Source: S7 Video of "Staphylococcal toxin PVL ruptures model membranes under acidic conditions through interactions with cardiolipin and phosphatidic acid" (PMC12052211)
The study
The authors examine how Panton-Valentine leukocidin (PVL), a two-part pore-forming toxin of Staphylococcus aureus, acts on human macrophages and membranes, and whether it matters during infection.

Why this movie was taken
It is one of a set of three infections (wild type, Δpvl, complemented Δpvl). Here wild-type human THP-1 macrophages (PMA-differentiated) were infected with the Δpvl deletion strain of S. aureus SF8300 (USA300), MOI 10, for 30 min, washed, treated with lysostaphin for 40 min, washed again and then imaged. Single panel: bright-field in grey; red, TMRM, which marks mitochondria with membrane potential and also stains bacteria; blue, Draq7, a DNA dye that enters cells whose plasma membrane has lost integrity. Widefield, 10x objective, 37°C. Printed clock 00:00 to 12:00, read as hours:minutes; 25 frames, so about 30 min apart, as in the methods (the caption says 15 min). The scale bar is unlabelled; the related figure uses 50 µm.

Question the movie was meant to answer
With bacteria lacking PVL, what happens over time to the macrophages and to the bacteria, inside and outside the cells?

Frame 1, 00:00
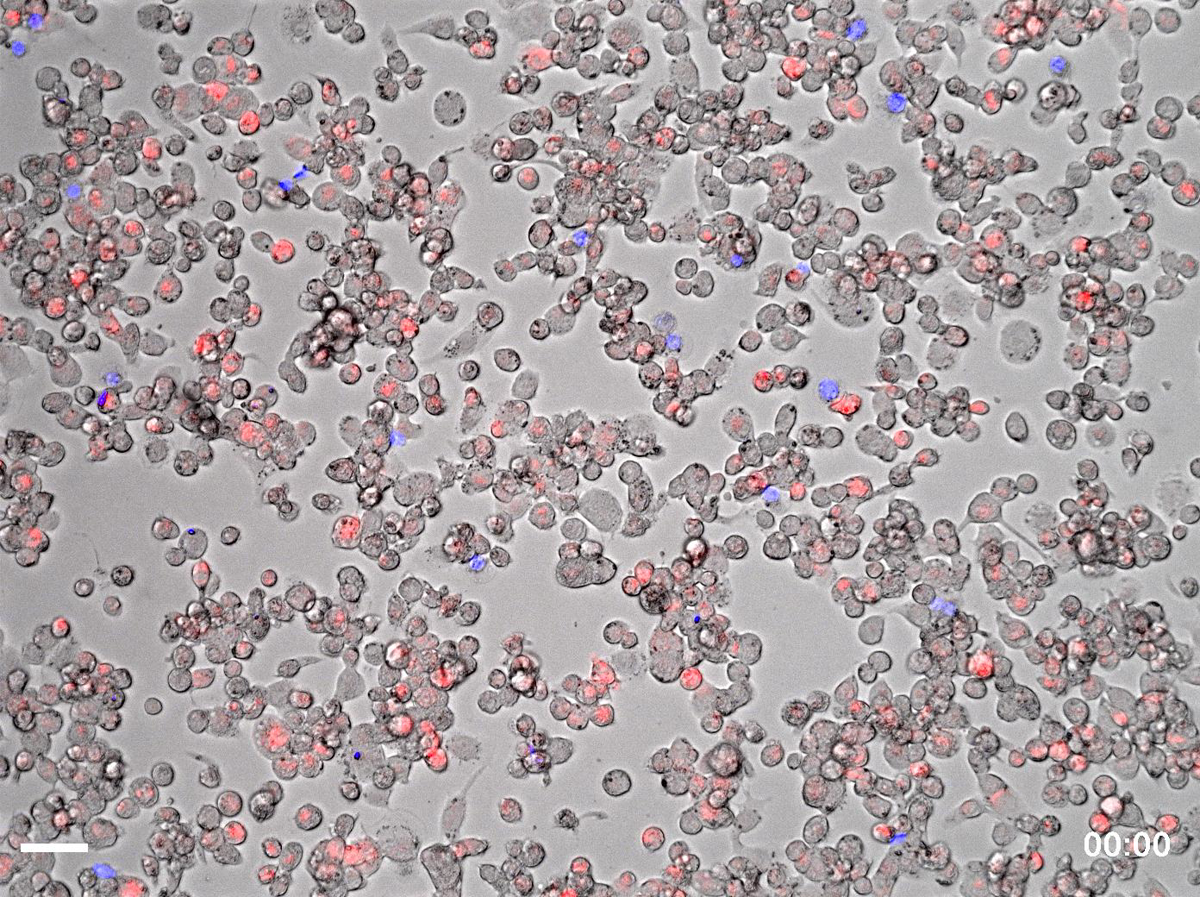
These PMA-differentiated THP-1 macrophages have had 30 minutes to engulf S. aureus. Lysostaphin, which cleaves the staphylococcal cell wall but should not reach bacteria inside intact cells, was then used to clear those left outside, so the infection should restart mainly from phagosomes. Normally a macrophage acidifies that compartment and attacks its contents with oxidants and enzymes, yet in other work S. aureus often survives there, multiplies and breaks out. PVL can assemble into pores in human myeloid membranes bearing its receptors, the C5a receptors; this strain lacks it, so the film tests what the remaining bacterial weapons and the host's own death programmes can do.

At the start the population is largely alive. Most cells, rounded and clustered or spread with short processes, exclude Draq7; only a couple of dozen nuclei or compact fragments take it up, probably losses from handling or early infection. TMRM is retained inside many cells, strongly in some and faintly in others, consistent with polarised mitochondria, although ingested bacteria could contribute. Dark granules in the cytoplasm may be vesicles or bacteria, which 10x cannot separate. The spaces between cells are clear, with no visible bacterial growth, as expected after lysostaphin and washing.

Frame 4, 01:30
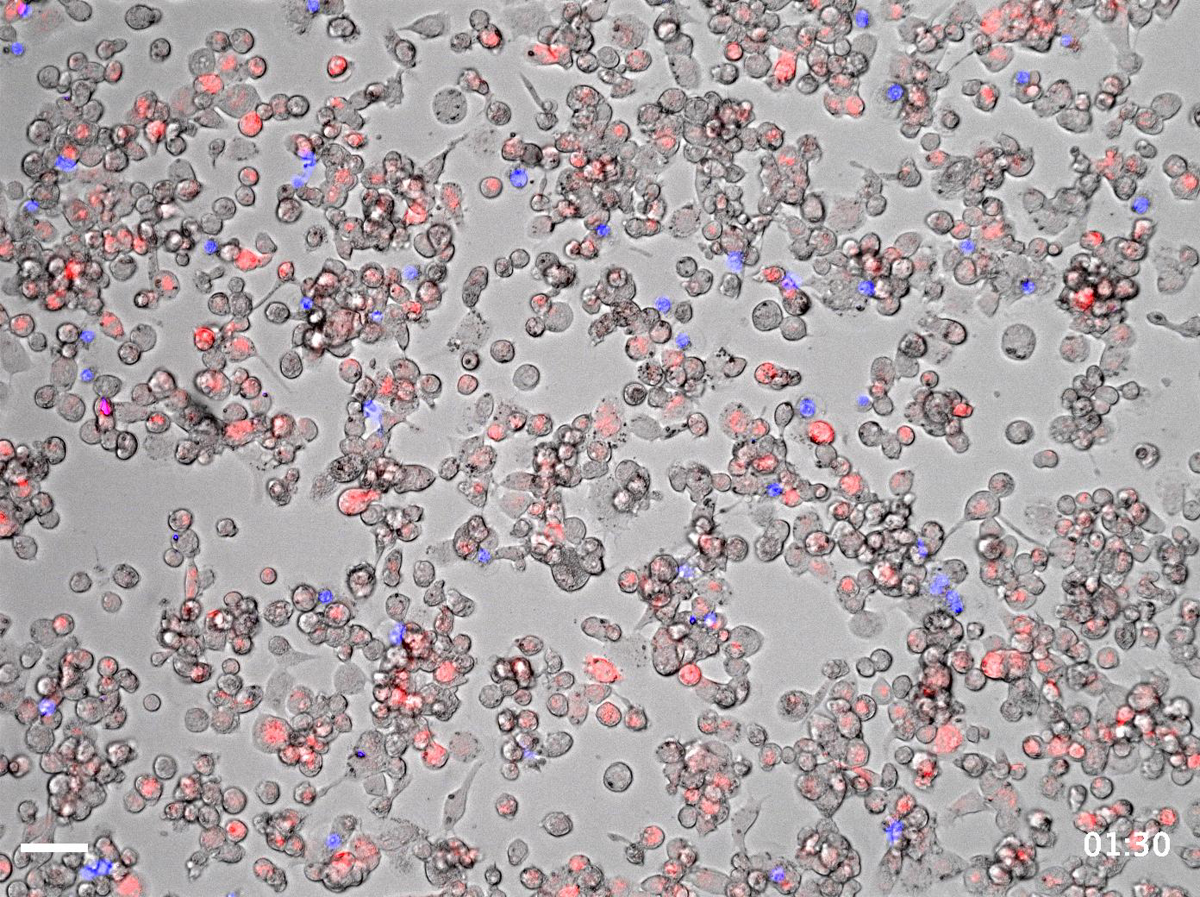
The macrophages are mostly holding the infection over these 90 minutes, dying singly rather than as a population. Draq7-positive nuclei rise from about thirty to about fifty, with much of the rise in the first half hour, and new ones appear scattered among neighbours that still exclude the dye. That pattern fits failure of individual cells, perhaps those carrying more bacteria, better than a toxin reaching all of them at once. Other S. aureus toxins, pyroptosis or delayed handling damage could each breach these membranes, and the movie cannot separate them.

One corpse hints at what some of these deaths release. At 01:30 a Draq7-positive nucleus lying against a spread macrophage carries a small clump of coarse TMRM-stained granules. Mitochondria rarely stay polarised after rupture, so these are probably live bacteria on or in the dead cell.

The survivors remain active: they shift position, change shape and regroup within clusters, and many keep TMRM, so mitochondrial polarisation has not broadly collapsed. The spaces between cells otherwise stay clear, though bacterial multiplication inside phagosomes would be hard to detect at 10x.

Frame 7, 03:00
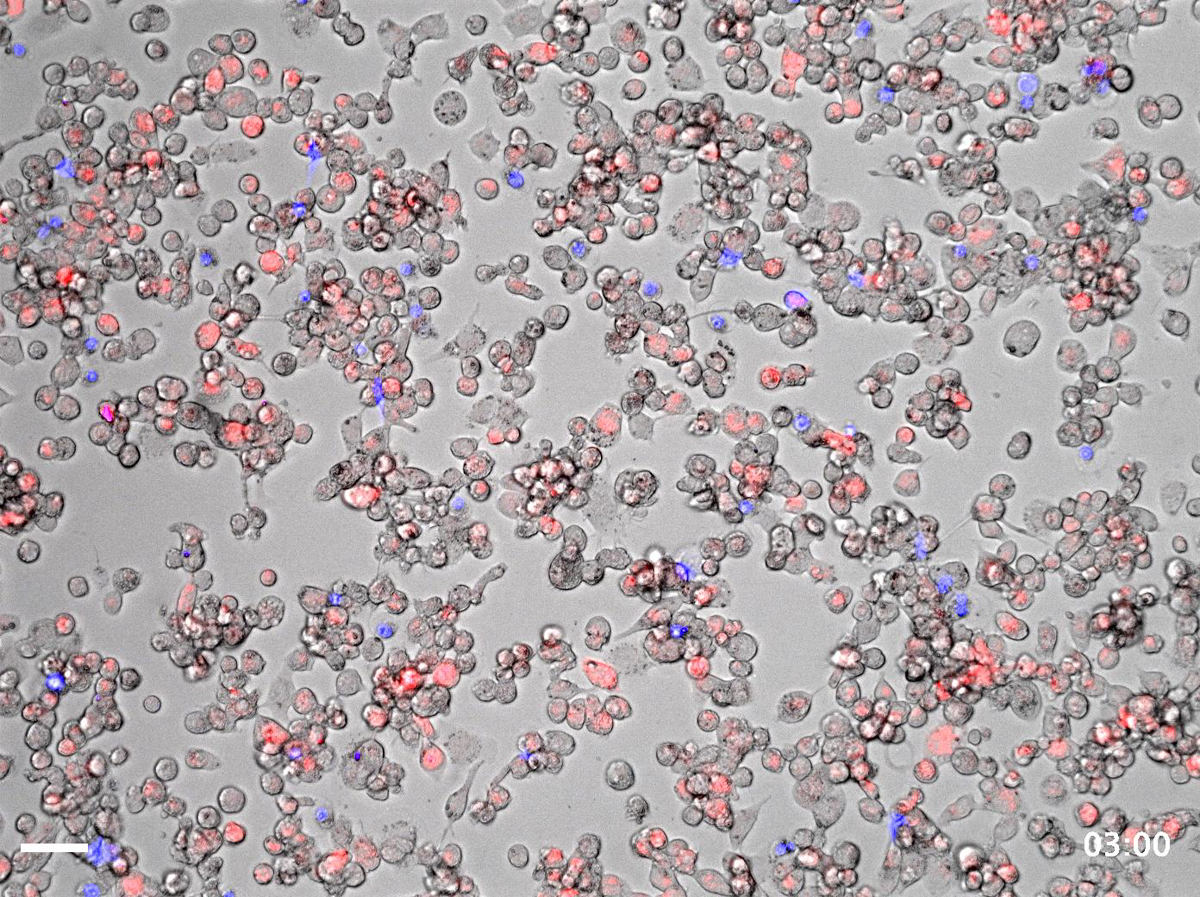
The macrophage population still looks healthy, but containment is already failing around single corpses. Draq7-positive nuclei stay near fifty, so whatever toxins the bacteria make without PVL have not caused widespread membrane failure by three hours.

The corpse that carried TMRM-stained granules at 01:30 shows the likely route. Its granules spread at 02:00, several Draq7-negative macrophages press onto it at 02:30, probably trying to engulf it, and by 03:00 several permeable nuclei surround a wider granular mass. Bacteria are therefore probably growing there and killing the phagocytes that reach them. Similar faint granules appear from 02:00 to 03:00 between two cells that were already dead at the start, and beside a corpse at the edge of another cluster. Trapped mitochondria are a weaker explanation, because the granules increase while the cells around them die.

Elsewhere the spaces between cells stay clear. Living macrophages keep crawling and draw together into tighter clumps, and many still hold TMRM, so they have the energy and working cytoskeleton to move. Other surviving phagocytes may be killing their cargo, or bacteria may be multiplying below what 10x can show.

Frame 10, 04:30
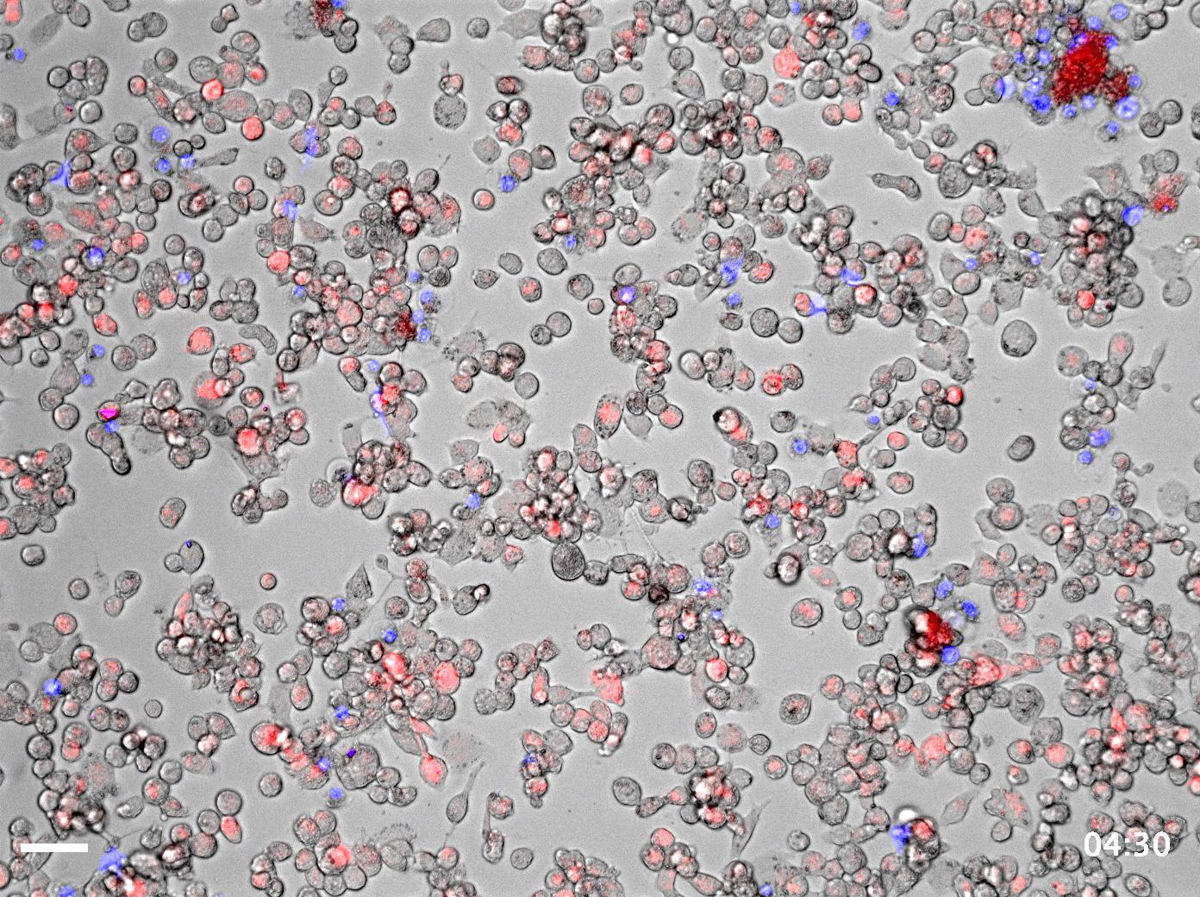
Containment has failed at a few sites, where S. aureus is now multiplying as dense colonies. The granular, TMRM-stained mass on the first corpse expands to about three cell widths, its area more than doubling in the last half hour. That speed and texture fit bacterial division, not mitochondria. The likely sequence is growth inside a macrophage, rupture, then outgrowth on the remains; in other work USA300 starts replicating in mature phagolysosomes (PMC6050959).

The other early granule sites follow. Beside the pair of old corpses, macrophages gather over the granules by 03:30 and a dense mass forms with a newly permeable nucleus next to it; a third, smaller mass forms beside corpses at the edge of another cluster. A satellite appears next to the first colony where a TMRM-bright cell lay against a corpse at 04:00.

Draq7-positive nuclei rise from about fifty to about eighty, and more than half of the new ones lie within two to three cell widths of TMRM-rich sites, with about a dozen rimming the largest colony. Killing so far therefore looks local, perhaps through other leukocidins such as LukAB, which kills THP-1 monocytes from inside or outside (PMC4466499), alpha-toxin or phenol-soluble modulins, or through neighbours engulfing too many bacteria.

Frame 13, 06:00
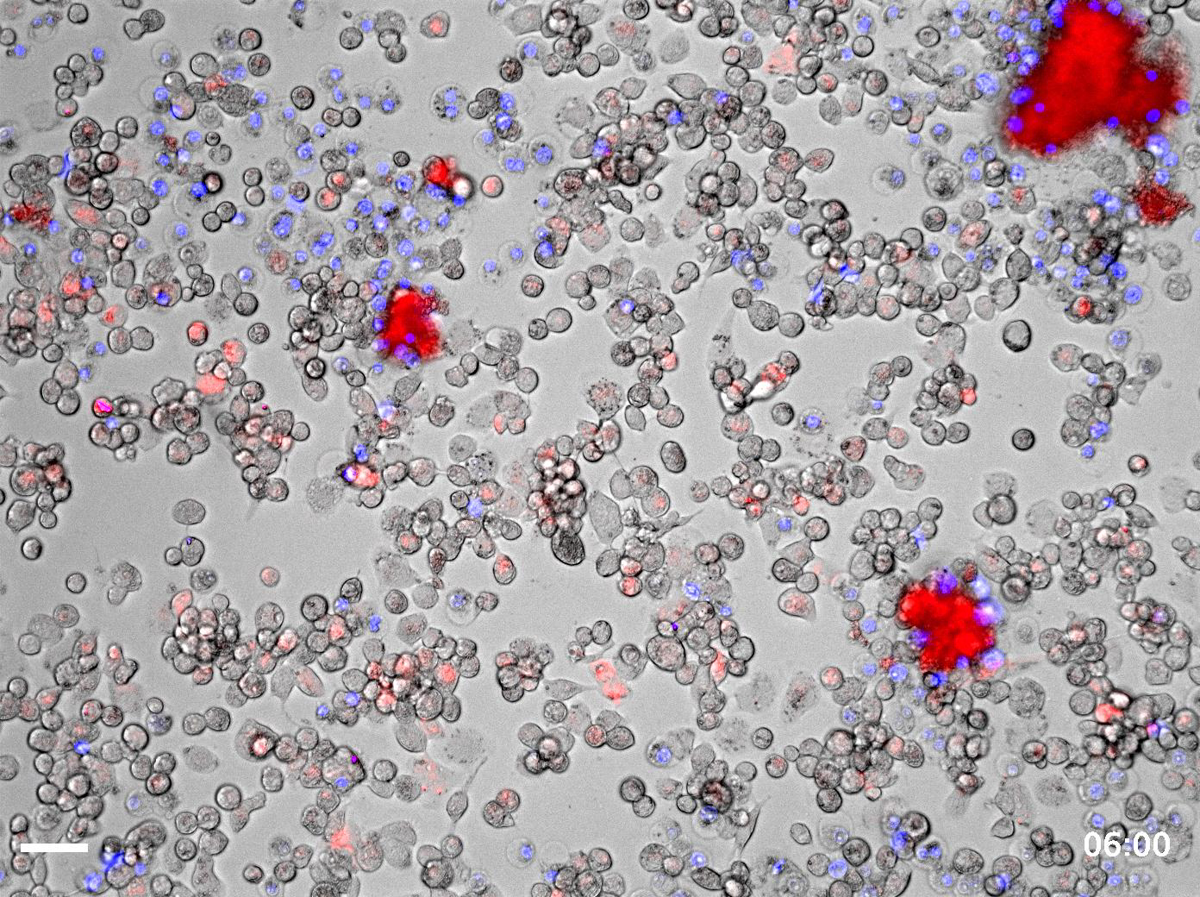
The bacteria are now in rapid outgrowth, and macrophage death has spread well beyond the colony edges. The largest colony grows five- to sevenfold in area in 90 minutes, doubling about every half hour, and overruns its rim of dead cells, whose Draq7-positive nuclei now lie within or over it. The second and third colonies and a focus above the third also become dense TMRM-stained masses.

Draq7-positive nuclei rise from about eighty to well over two hundred, most of them after 05:00. Many are pale, swollen ghosts around a compact nucleus, which fits lytic death with membrane rupture. Killing no longer tracks the colonies: only about a fifth of the nuclei that become permeable between 05:30 and 06:00 lie within two to three cell widths of one. A whole cluster above the third colony dies beside small foci, while some cells touching that colony still exclude Draq7. Diffusing PVL-independent toxins, uneven bacterial loads or spreading pyroptosis could explain this.

Many Draq7-negative macrophages also lose TMRM, even far from colonies. Their mitochondria may be depolarising before membrane failure, but dye uptake by the growing bacteria could also deplete the signal.

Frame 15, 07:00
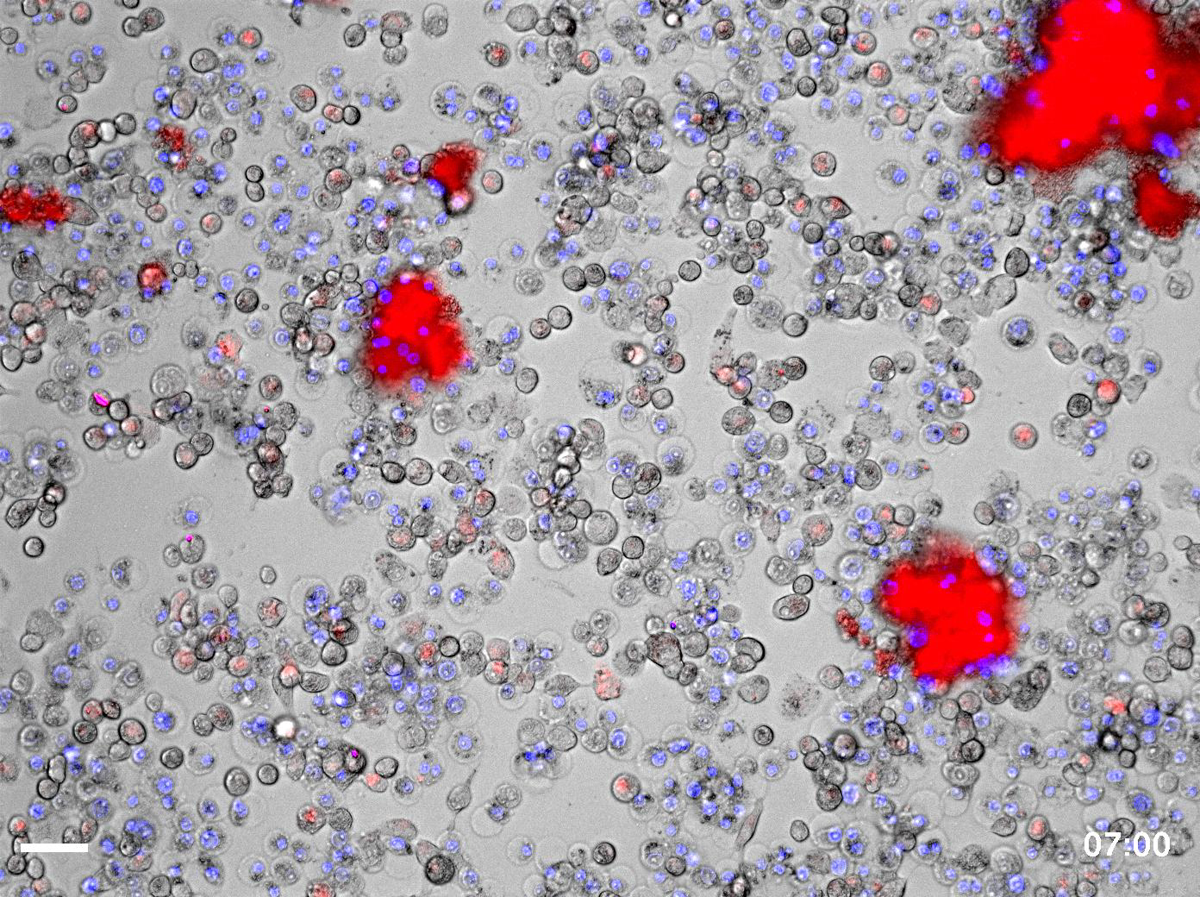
Macrophage death has become population-wide, outrunning the colonies. Draq7-positive nuclei climb from a little over two hundred to more than five hundred in an hour, and the half of the field with fewest early deaths joins in by 06:30. Many sit in pale, swollen ghosts, so lytic rupture still dominates. An isolated macrophage between the two largest colonies, touching neither colony nor neighbour, swells and admits Draq7 between 06:30 and 07:00. Direct contact is therefore not required, which favours secreted PVL-independent toxins or a death programme triggered by bacteria inside the cell.

Some rounded cells still exclude Draq7 even close to colonies, perhaps because they differ in receptors, bacterial load or membrane repair. Another isolated survivor gains TMRM without Draq7, through renewed polarisation or growing intracellular bacteria. Dye depletion cannot explain that gain, although it may still contribute to the loss in other cells.

S. aureus keeps multiplying: the second and third colonies more than double in area, the largest spreads almost to its satellite, and small foci elsewhere enlarge. Dead nuclei remain embedded within the colonies, and lysing hosts probably supply nutrients.

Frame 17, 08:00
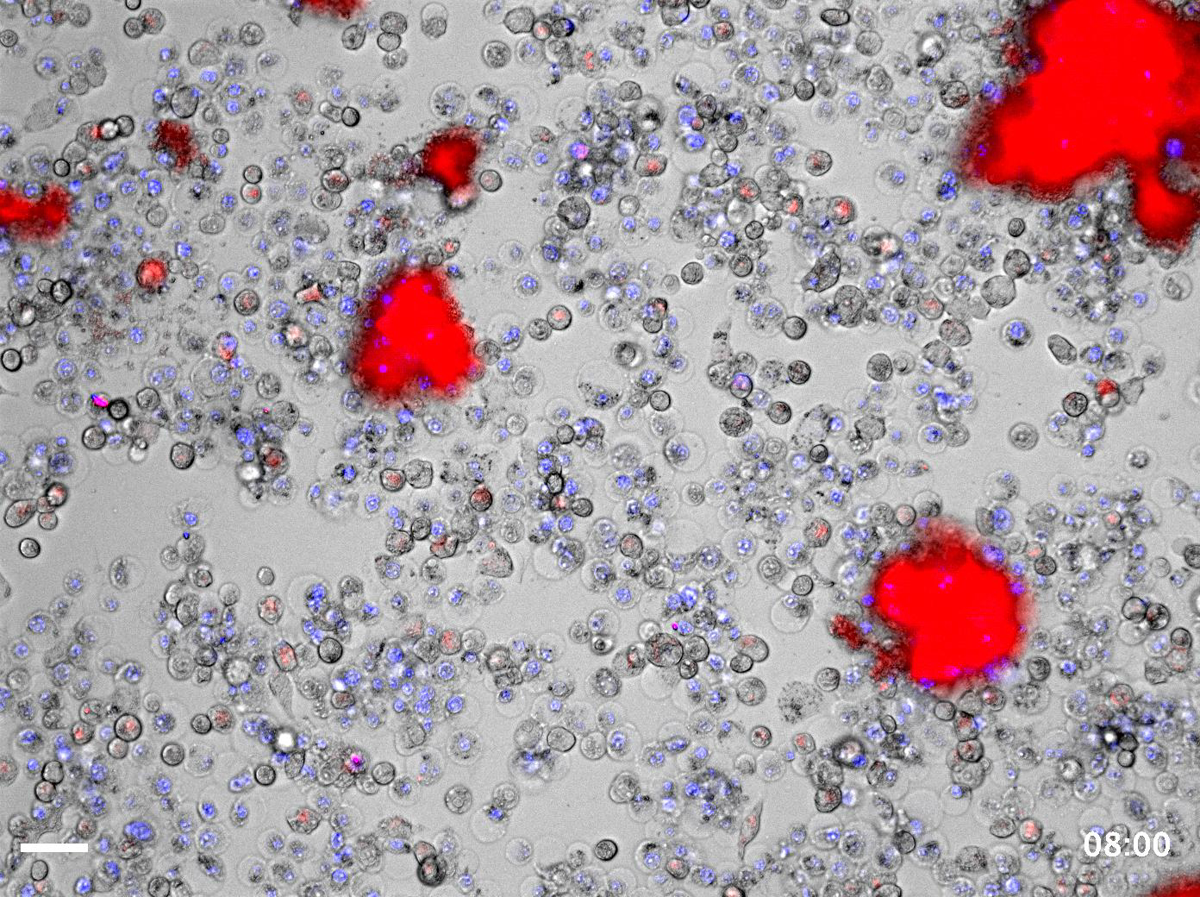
The wave of macrophage lysis reaches its peak and is now working through the remaining survivors. Draq7-positive nuclei reach about 660 at 07:30, then fewer are detectable by 08:00 although dark-rimmed cells are still becoming pale ghosts. Permeable nuclei of every age lose roughly half their brightness between 07:00 and 08:00, including early ones that had faded only slowly for hours. Simple bleaching would not start so abruptly, so DNA breakdown by host or staphylococcal nucleases, or sharing of a limited dye pool among hundreds of new nuclei, is more likely. Draq7 now undercounts the dead.

Fewer Draq7-negative cells retain TMRM. The isolated survivor that had gained TMRM loses it by 07:30, then looks paler with a wide halo at 08:00, still without clear Draq7 staining. Its earlier signal was therefore probably mitochondrial, which supports depolarisation before nuclear dye entry.

The bacteria still multiply, but the second and third colonies widen by only about a third, perhaps through crowding, nutrient limits or upward growth. The largest fuses with its satellite, and granular growth extends from the focus above the third colony. Between small foci, granular material darkens with only weak TMRM, probably poorly polarised or under-stained bacteria. One TMRM-filled focus there stays one cell wide, possibly bacteria still held within a host.

